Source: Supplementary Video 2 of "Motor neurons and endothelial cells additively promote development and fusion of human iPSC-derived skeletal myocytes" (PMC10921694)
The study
The authors grow human iPSC-derived skeletal myocytes (line Penn123i-SV20) alone, with human iPSC-derived motor neurons, with primary human umbilical vein endothelial cells (HUVEC), or with both, and compare the muscle cells' shape, gene expression and secreted factors.

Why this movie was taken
It shows the live triculture (MYO + MN + EC) at 21 days in vitro; Supplementary Video 1 is the culture without endothelial cells. Myocytes were differentiated for 7 days on a flat coated surface, motor neurons were added on top, and HUVEC were added 7 days later, followed by 7 days in triculture media. One greyscale panel with white margins, apparently transmitted light (the imaging mode is not stated), with no fluorescent markers, so the three cell types are not distinguished by colour. No stimulation is described. No clock, scale bar or frame interval is given; many frames in the file are repeats.

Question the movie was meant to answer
How do the myofibers in this triculture behave over time when left unstimulated: is there any movement, and if so where and in what pattern?

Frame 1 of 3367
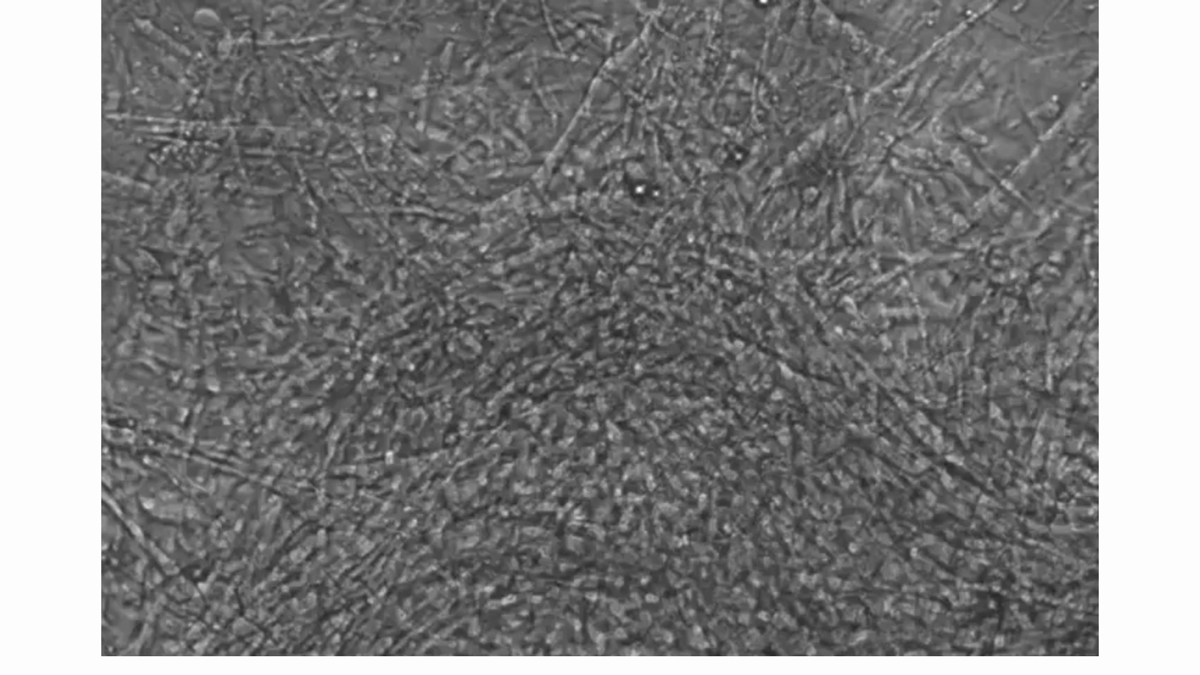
This is a three-week-old human neuromuscular culture, in which iPSC-derived myoblasts have had time to fuse into multinucleated myofibers, with motor neurons and then HUVEC added on top. In a working myofiber, an action potential releases calcium from the sarcoplasmic reticulum, actin-myosin sarcomeres shorten, and calcium reuptake lets the fiber relax. Motor neurons normally trigger this by releasing acetylcholine onto the fiber, although cultured myotubes are known from other work to twitch without nerve input as well. Endothelial cells cannot drive a twitch directly, but their secreted factors may support muscle maturation. With no stimulus applied, any shortening would have to arise within the culture, and its pattern could show whether fibers act singly or together.

The cells now form a dense, probably multilayered sheet. Long, straight processes cross its sparser edge, the thicker ones probably myofibers, while bundles of elongated cells sweep in arcs around a crowded mass of short, rounded profiles. Those profiles could be mononucleated myogenic cells, HUVEC or neuronal cell bodies; without markers, shape alone cannot assign them, and thin neurites cannot be told from slender myotubes. The bundles' shared alignment would let fibers pull along a common axis, but one still frame cannot show whether any are contracting.

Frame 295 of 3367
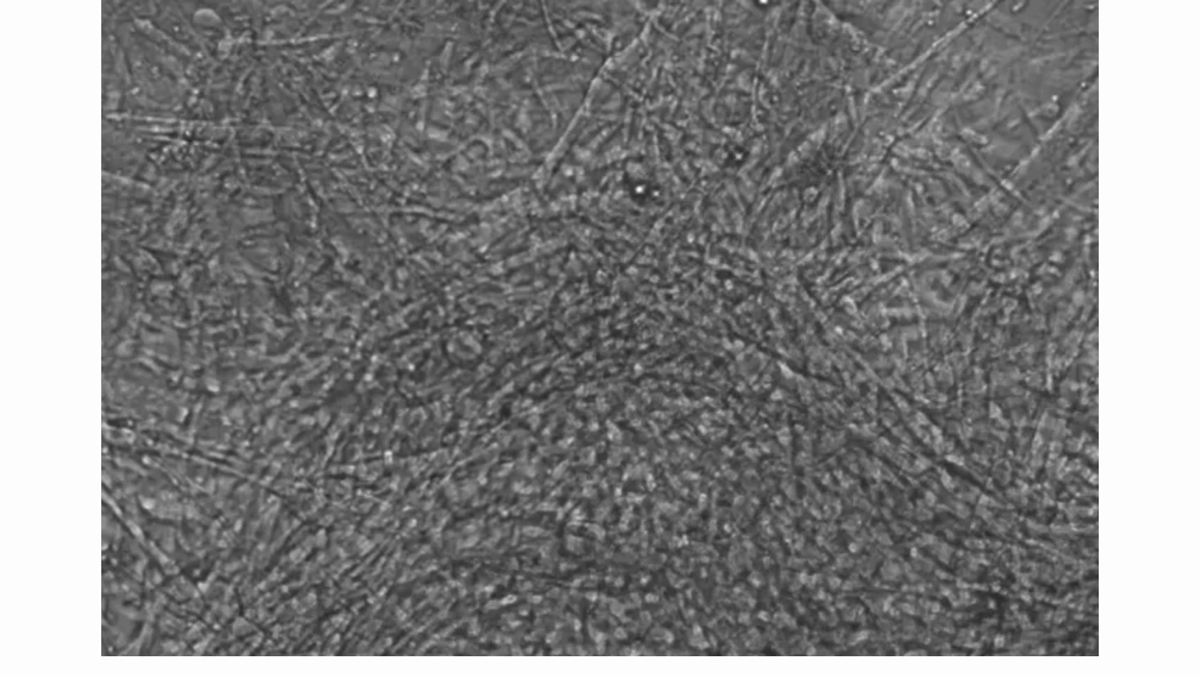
The myofibers contract on their own in this interval. In the left-hand limb of the arcing bundles, a patch of fibers jumps along its axis toward the crowded central mass and then slides back more slowly, five times, carrying the small bright body on the slender process with it. Between about frames 60 and 130 it pauses and lies still in the outer position. That is therefore probably the relaxed length, and the fast inward jump the shortening. After the pause the beats follow one another roughly every 40 frames.

A second contraction begins at about frame 151. The thick process running from the sparser edge into the sheet draws in at both ends, holds, and lets go by about frame 200. Its middle hardly moves, which is what a fiber shortening between two attachments should do, and the right-hand limb stays still, so the whole dish has not shifted. Each jump is probably a calcium-triggered actin-myosin twitch. The movie does not show whether a motor neuron or the fiber's own membrane fires it.

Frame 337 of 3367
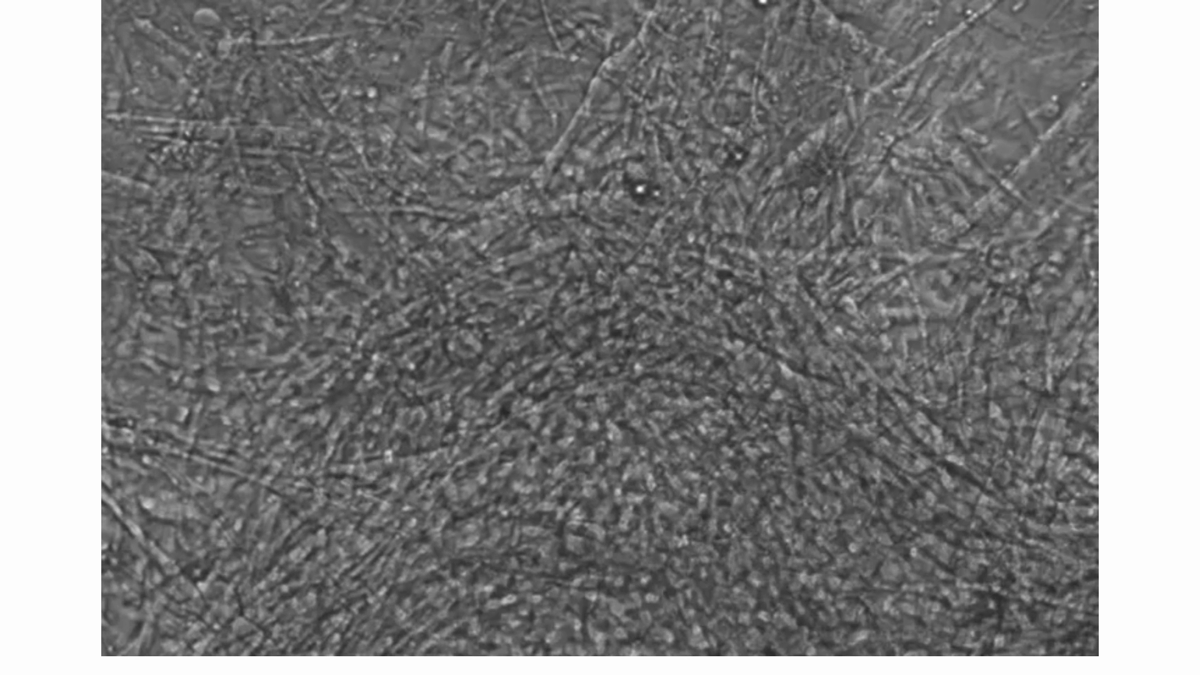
The thick process at the sparser edge is contracting again. It shortens at about frame 325 and is still held short at frame 337: its upper end is drawn down toward the sheet and the cells at its lower end are pulled up toward it, while the straight processes farther along the edge stay put. The left-hand bundle makes one beat of its own, starting near frame 299, and has already relaxed while the thick process is still shortened.

The two therefore do not share a trigger on this occasion. The bundle gives a brief twitch, whereas the thick process stays short for longer, probably because calcium remains high through a burst of action potentials or is cleared slowly in an immature fiber. The tug spreads sideways as well: the left-hand bundle shifts slightly across its own axis, toward the lower end of the thick process, so the cells are mechanically tied together even though they fire separately.

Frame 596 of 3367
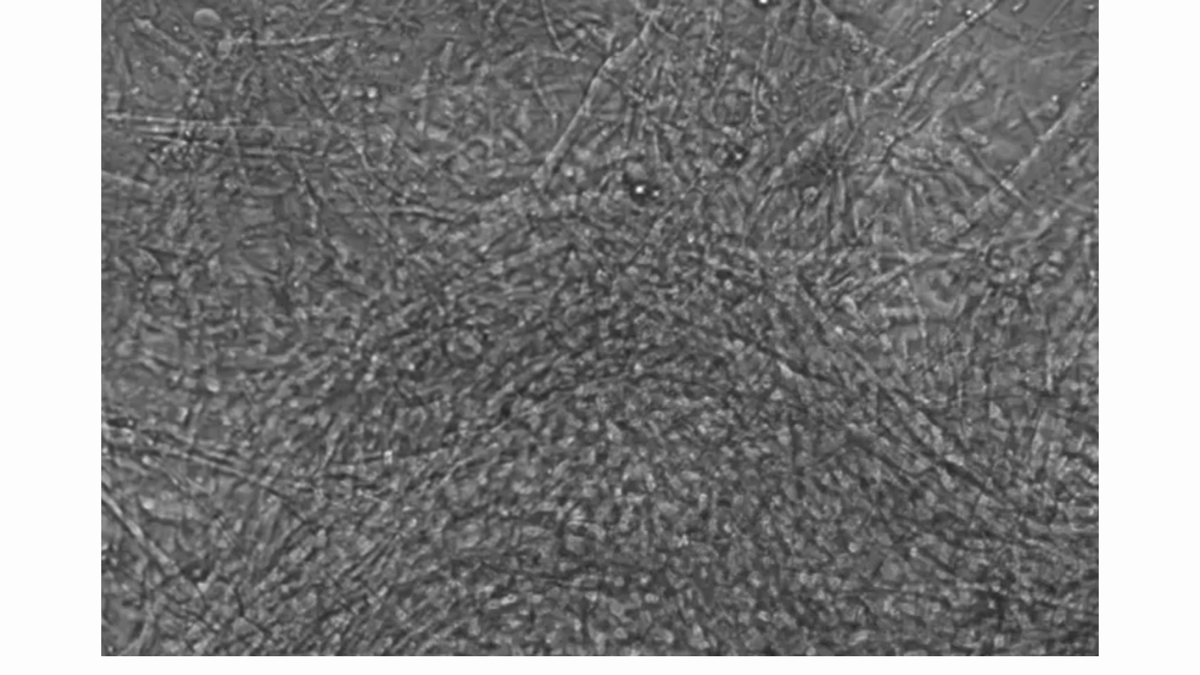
The left-hand bundle beats steadily through this stretch, six times at about 40 to 48 frames per beat, and is back in its relaxed position at frame 596. In each cycle the fibers jump inward toward the central mass, hold briefly, then slide back, so relaxation takes longer than shortening, as expected when calcium has to be pumped back into the sarcoplasmic reticulum.

The thick process at the sparser edge relaxes from its earlier contraction by about frame 375, with a faint tail, and shortens once more between about frames 487 and 535. A third patch, higher on the left limb toward the crown of the arc, pulls obliquely upward roughly every 90 frames. At least three sites are therefore active at different rates. A common pacemaker or a fully coupled sheet would probably have moved them together, so single fibers or small groups are more likely to be firing separately, whether from their own membranes or from different motor neurons.

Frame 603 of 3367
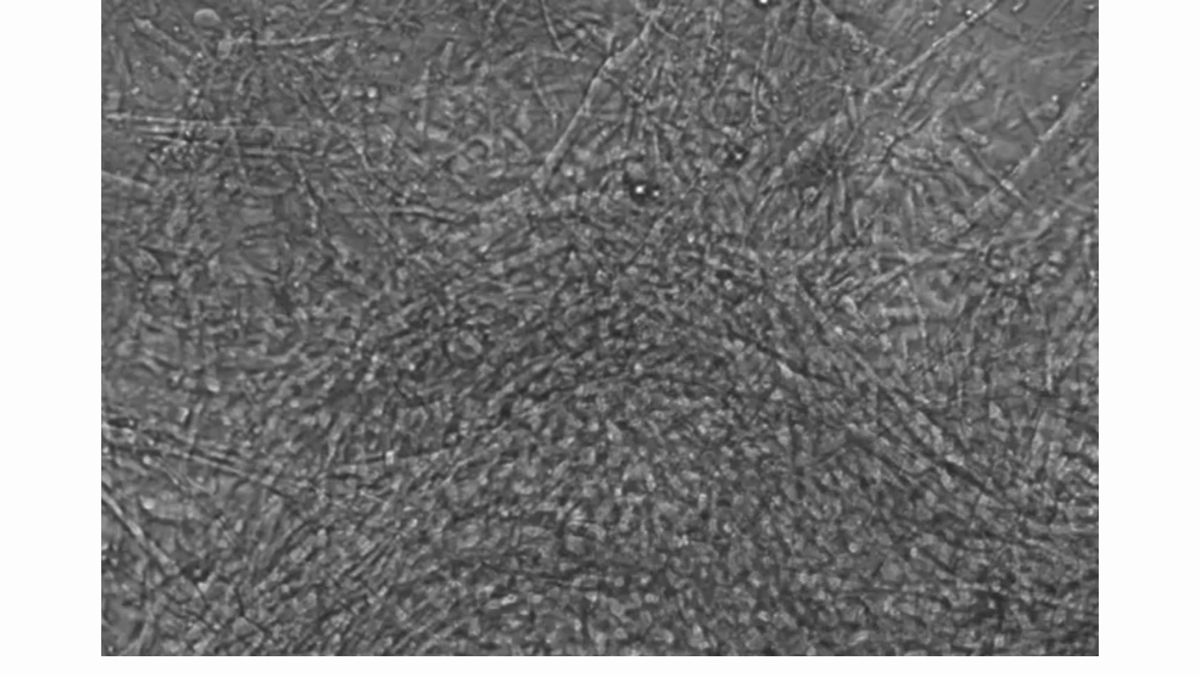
The left-hand bundle starts its next beat. The small bright body and its slender process move along the line of the process toward the central mass, and the surrounding fibers of that limb move with them in the same direction. The thick process at the sparser edge and the right-hand limb stay in place, so this is not stage drift.

This is the fast phase of a twitch: calcium release lets the sarcomeres shorten, and the attached cells are carried a short way before adhesion stops them. Nearby cell edges also look crisper because the image is refreshed at this moment, but sharpening alone would not carry a whole patch one way along a fiber axis. The movement is real and local. Nothing here shows whether a motor neuron released acetylcholine or the fiber depolarised by itself.

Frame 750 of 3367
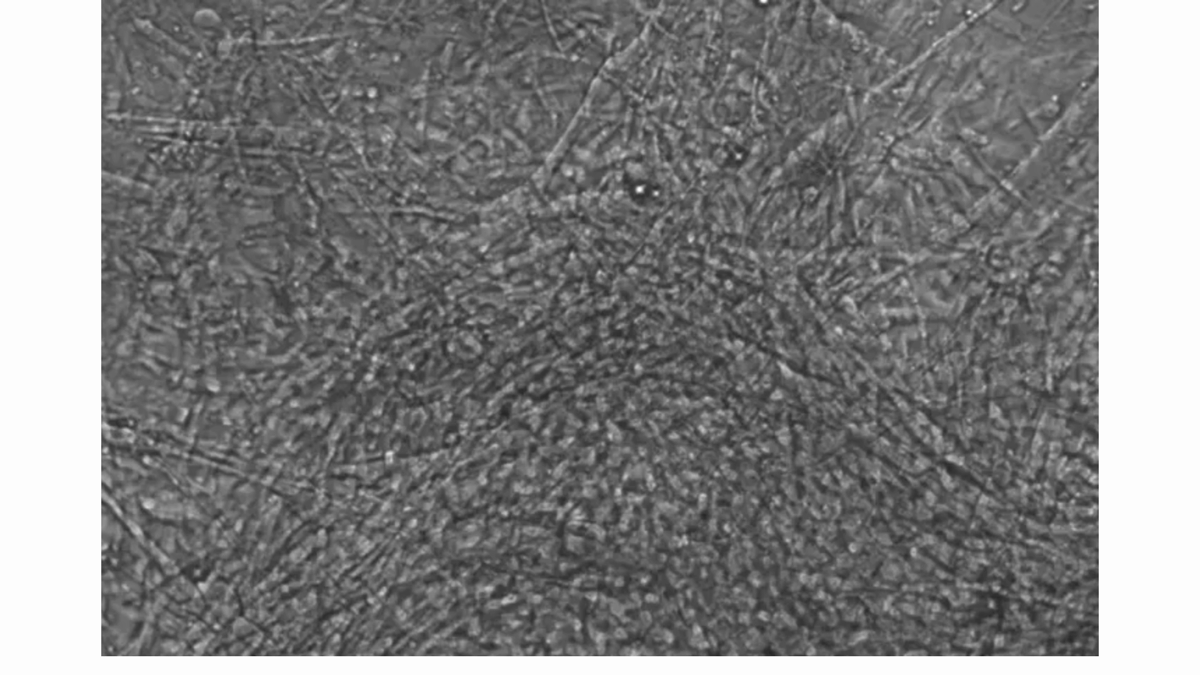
The left-hand bundle completes the twitch that began near frame 600 and beats about three times more. The small bright body moves with it, inward on each shortening and outward on each relaxation, so it works as a natural marker on the contracting fibers. The third patch, higher on the same limb, makes a pull near frame 667 that falls between two bundle beats.

The thick process at the sparser edge stays relaxed, which shows that its contractions are not set off by every beat of the bundle. The bundle's rhythm is regular and the thick process's is sporadic, which suggests different membrane excitability or different nerve inputs. The right-hand limb and the straight processes elsewhere at the edge do not move, so most of the visible sheet is quiet or too weak to shift its attachments.

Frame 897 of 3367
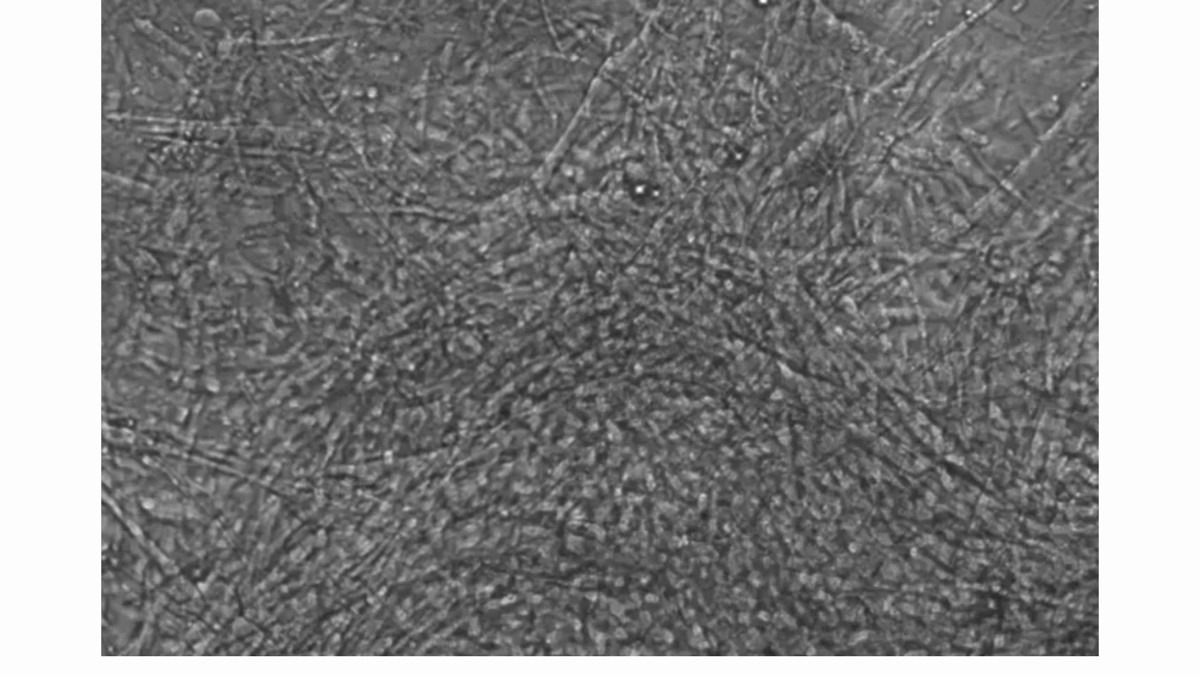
The thick process at the sparser edge contracts for the fourth time, after more than 300 frames of rest. It shortens at about frame 841, is held for about 50 frames, and has nearly relaxed by frame 897. Its upper end is drawn down the fiber and the cells around its lower end are pulled up toward it, while its middle stays almost still and the right-hand limb does not move.

The left-hand bundle meanwhile keeps its own rhythm with three beats and is relaxed at the end of the interval. The long contraction neither resets nor stops these beats, although it tugs the bundle slightly sideways. The active fibers are thus linked mechanically, through shared adhesions and neighbouring cells, but show no sign here of electrical coupling. A motor neuron firing a short burst onto one fiber could produce the sustained shortening, as could a prolonged action potential or slow calcium reuptake.

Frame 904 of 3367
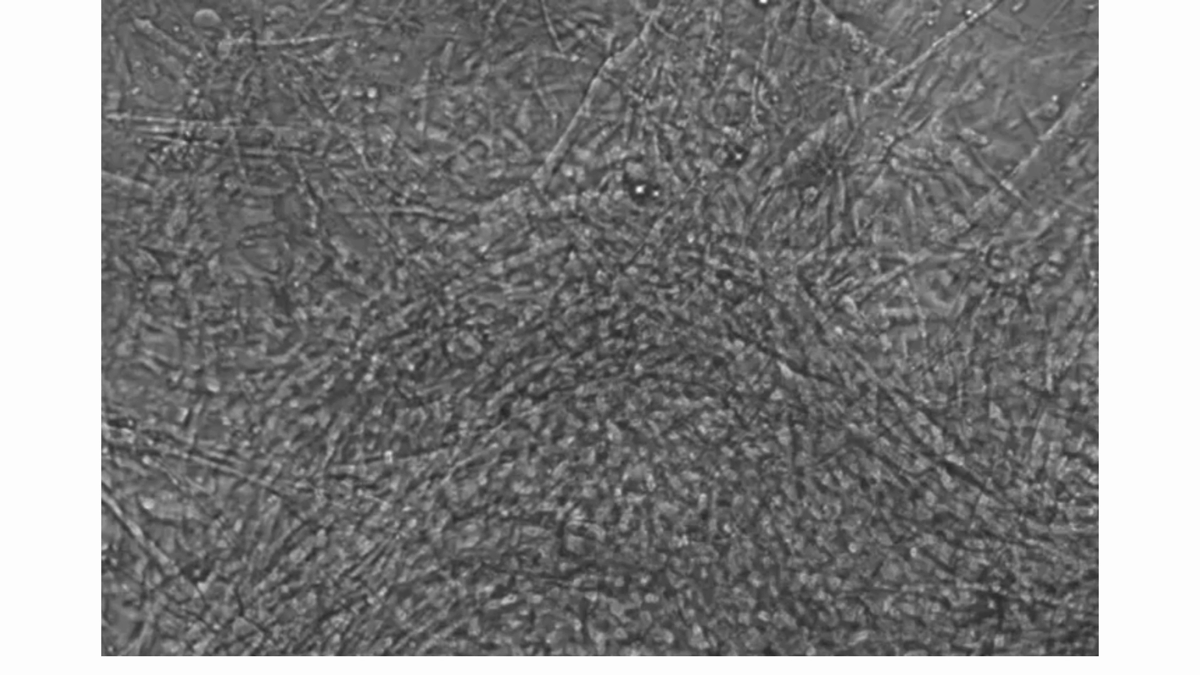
The active fibers are between contractions in this short interval. The left-hand bundle lies in its outer, relaxed position at the end of one beat and has not started the next, and the thick process at the sparser edge keeps only the small residual shortening left from its last contraction. The bright body looks narrower and nearby edges crisper, but the patch as a whole hardly moves; this is an image refresh.

The stillness here is a phase of the cycle, when calcium has been pumped back and few cross-bridges pull. It does not count against the beats before it, in which the body and its neighbours travelled together along the fiber axis and returned.

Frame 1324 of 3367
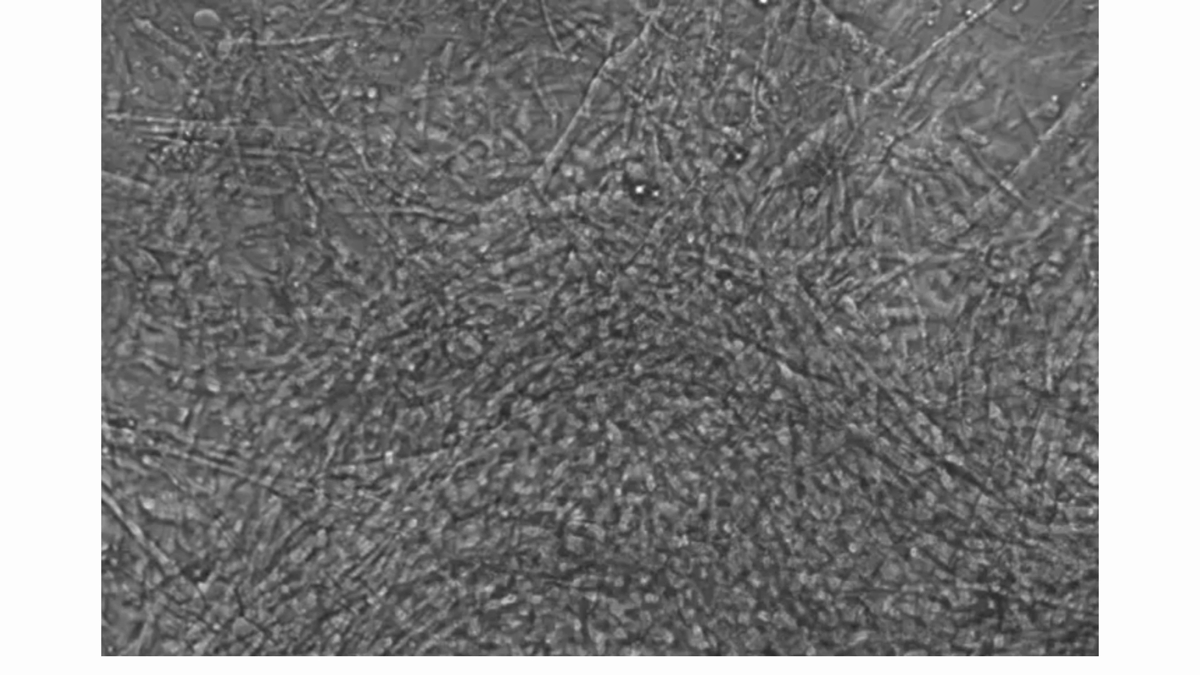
The left-hand bundle is the main active tissue in this long interval. It beats ten times, about 43 frames apart, and is on its way back outward at frame 1324. Each beat carries the small bright body and neighbouring fibers toward the central mass, and a patch inside that mass moves the opposite way, toward the bundle, at the same time. The two patches could be attachment regions of a contracting group whose ends converge, although the cells between them barely move, so separate fibers firing together is also possible.

The third patch, higher on the limb, contracts about every 80 frames and slips in and out of step with the bundle, which argues for its own trigger. The thick process at the sparser edge stays at rest throughout. Sustained, regular beating with one silent neighbour fits autonomous firing of individual fibers or separate motor neuron inputs better than a signal shared by the whole culture.

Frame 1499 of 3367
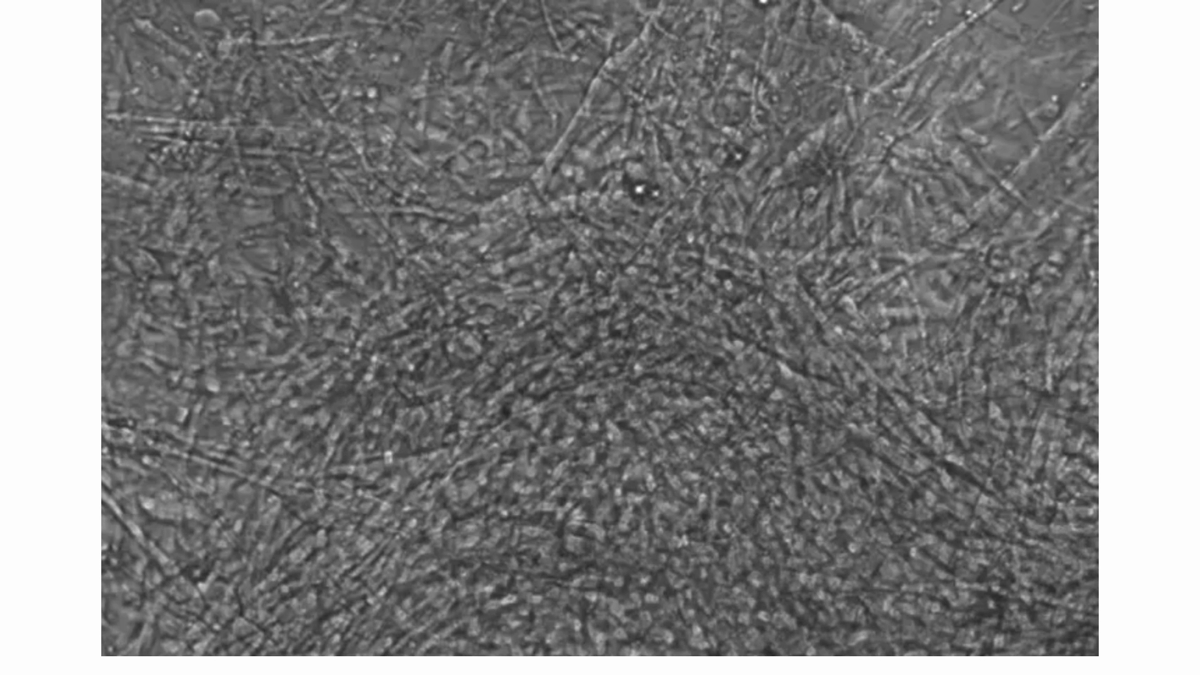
The left-hand bundle beats four more times, with the same fast inward jump and slower return, and the small bright body travels back and forth along its process with each one. Beats are spaced about 39 to 46 frames apart, so the rhythm is steady without being exact.

The thick process at the sparser edge remains relaxed and the right-hand limb still shows no pull. The third patch higher on the left limb contracts about half as often as the bundle. Such steady beating needs repeated excitation followed each time by calcium reuptake, so the excitation-contraction machinery in these fibers is working. In other human stem-cell cultures myotubes can fire repetitively by themselves (PMC4672046), so regularity alone does not show that motor neurons set the pace.

